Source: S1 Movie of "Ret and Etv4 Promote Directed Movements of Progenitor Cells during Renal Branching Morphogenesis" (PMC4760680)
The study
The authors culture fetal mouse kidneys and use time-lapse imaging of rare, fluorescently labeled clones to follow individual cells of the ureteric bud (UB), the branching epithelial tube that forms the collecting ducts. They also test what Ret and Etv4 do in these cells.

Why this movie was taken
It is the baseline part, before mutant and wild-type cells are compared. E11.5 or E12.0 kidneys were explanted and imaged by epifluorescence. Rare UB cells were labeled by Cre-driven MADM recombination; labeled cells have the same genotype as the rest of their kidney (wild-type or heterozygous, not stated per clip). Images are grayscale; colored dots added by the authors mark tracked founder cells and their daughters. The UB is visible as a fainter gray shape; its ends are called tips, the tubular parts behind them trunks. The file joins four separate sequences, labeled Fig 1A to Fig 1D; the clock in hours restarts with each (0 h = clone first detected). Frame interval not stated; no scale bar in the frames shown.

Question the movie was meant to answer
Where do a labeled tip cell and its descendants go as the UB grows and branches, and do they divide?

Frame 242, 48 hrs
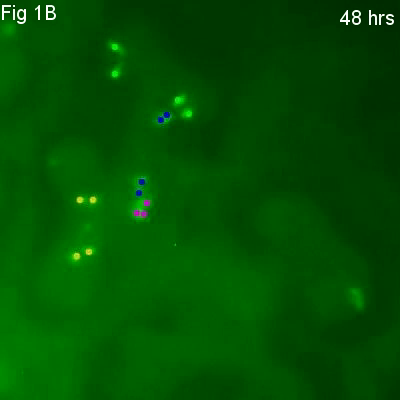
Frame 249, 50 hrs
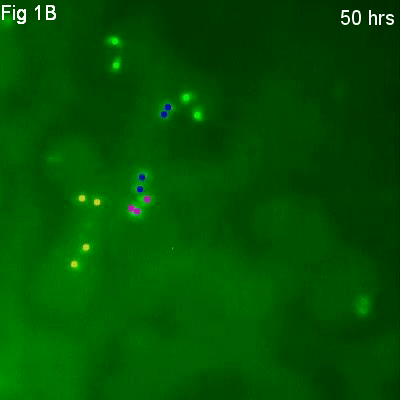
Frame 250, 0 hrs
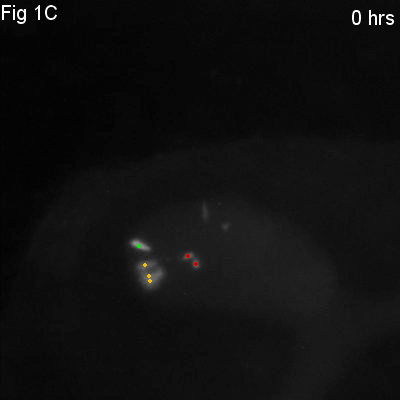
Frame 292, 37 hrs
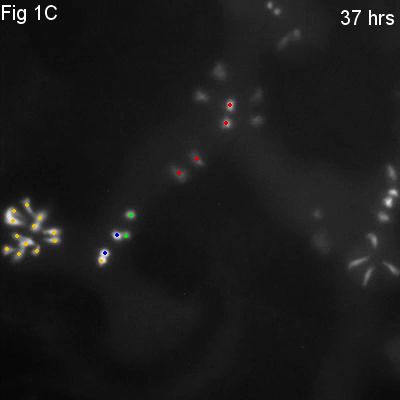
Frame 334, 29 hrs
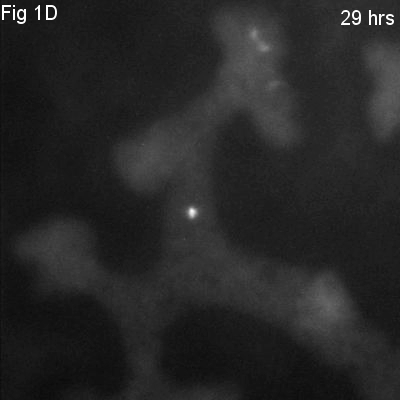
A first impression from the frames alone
New trunk nearly doubles in length with no division among the labelled cells that span it. Seen: from 21 h to 37 h the distance from the rearmost tracked trunk cell to the leading trailing cell grows roughly 1.9-fold (my reading of displayed positions, no scale bar). None of the nine labelled cells within that span divides. Shared drift cannot change this distance. Inference: this segment probably lengthens by neighbour exchange, cell stretching or division of unlabelled neighbours, not mainly by division of the cells already there. The earlier notes attribute trunk growth loosely to 'growth and rearrangement'; this stretch may separate the two.

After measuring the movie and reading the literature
A young kidney tubule narrows, then keeps lengthening
In one cultured mouse kidney a young collecting-duct trunk lengthened about 1.5-fold (1.9-fold by labelled cells, some of which slid backward) while none of nine tracked cells divided; most narrowing came early, as the authors reported, and the later lengthening could be ordinary growth by unlabelled cells.

First, what could not be tested: unlabelled divisions, neighbour exchange and tube depth are invisible in this single-plane movie, so every cause below is inference, and the case is one trunk in one kidney.

The ureteric bud lays down its trunk from cells left behind by the advancing tip. The first reader saw one such trunk nearly double in length while nine labelled cells stayed undivided. That holds. From 21 to 37 h the span between trailing orange and rearmost red cell grows 1.88-fold, and 0 of 9 cells divide. Four undotted fork cells also remain four, while tip cells divide.

The 1.9-fold figure overstates trunk growth. Two red cells slide back toward the fork cells, from 49 to 18 px; against those cells the trunk lengthens 1.5- to 1.7-fold.

Lengthening has two rates. Until about 28 h mean width falls 3.4% per hour as the clusters separate 3.4% per hour, and staggered cells form a file. The authors call this convergent extension, for 18-28 h, in the Fig 1C legend. After 28 h mean width falls only 0.2-0.9% per hour, depending on threshold, while the clusters separate 5.6% per hour. This part is in the movie but not in the figure. It is not a perfect plateau: the distal third keeps thinning, from 45 to 42 px, and by fork landmarks the early phase loses 6-10% of projected area.

The late phase needs nothing unusual. At the published mean trunk cycle of 22.4 h, unlabelled neighbours would add about 36% in 10 h, against a measured fork-based gain of 33-45%. Nor is 0 of 9 strong evidence: the cells are close relatives that divided shortly before the window, so at 37 h they are about 17-23 h old, just coming due. By 39 h their silence is mildly unlikely, but the paper records trunk cells undivided for over 40 h. In the other clip measured, Fig 1A, distance doubles while 3 of 3 labelled precursors divide; its width also falls first, but cannot be followed after 47 h.

So rearrangement is supported early, where it is already published, and not shown late, where division, insertion, spreading or flattening remain open. The nearest outside work reports UB trunks narrowing by neighbour exchange in 3D; cultured buds also narrow as they elongate. What may be new is only the timing, most lengthening after most narrowing, in one trunk. A membrane-labelled 3D movie with mitoses counted would decide it.

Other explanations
(a) Rearrangement without any division through 39 h, the first reader's leaning (about 15%). For: 0 of 9 divide; distal third keeps narrowing. Against: mean width nearly stops falling (-0.2 to -0.9 %/h) while cluster distance grows 5.6 %/h, so narrowing cannot supply the late length.
(b) Cell spreading or thinning in depth late (about 15%). For: outline brightness drops from about 16 to 12.6 grey levels. Against: confounded by focus and possible display scaling; labelled blobs blur late. Not decidable.
(c) Tilt as main cause (under 5%). Turning 209 px into 108 would need about 180 px (roughly 260 um) of depth, yet both ends look sharp at 21 h; tilt would not narrow the tube or line up cells. Smaller tilt may change values by some percent.
(d) Slip of red cells: SEEN, and part of the 1.9x; not all, since fork-based spans grow 1.5-1.7x.
(e) Drift, splice, zoom (under 2%): pairwise distances; large frame change at 16 h only.

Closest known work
PMC4760680 (source, opened): same clone and movie; convergent extension named for 18-28 h. New here: measurements, and 29-39 h.
PMC12710801 (nearest outside paper, opened, passages plus one section): 3D live imaging of UB trunks; control trunks narrow about 50% while elongating, with rosette-based neighbour exchange; divisions occur in the trunk and are not aligned with its axis. Same tissue and mechanism, stronger method. Left as possibly new: most lengthening coming after most narrowing, in one trunk.
PMC8126414 (opened, passages): cultured UB and lung branches decrease in diameter as they elongate; proposes shear stress; no cell lineages in the parts read.
PMC10300433 (opened, passages): mammary branches elongate by retrograde flow of lagging cells fed by tip proliferation; resembles the slip, other organ.
PMC4251826 (abstract only): fly renal tubule convergent extension.

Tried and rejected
Splice or zoom: not in the window. Hidden divisions: none visible. Tilt as main cause: implausible depth. Red cells as fixed landmarks: rejected. First width measure failed on bright cells; masked and repeated at three thresholds. Strictly constant late width: narrowed, since the distal third still thins. 'No division' as a rule: fails in Fig 1A. Late width in Fig 1A: not measurable. Brightness as thickness: confounded.

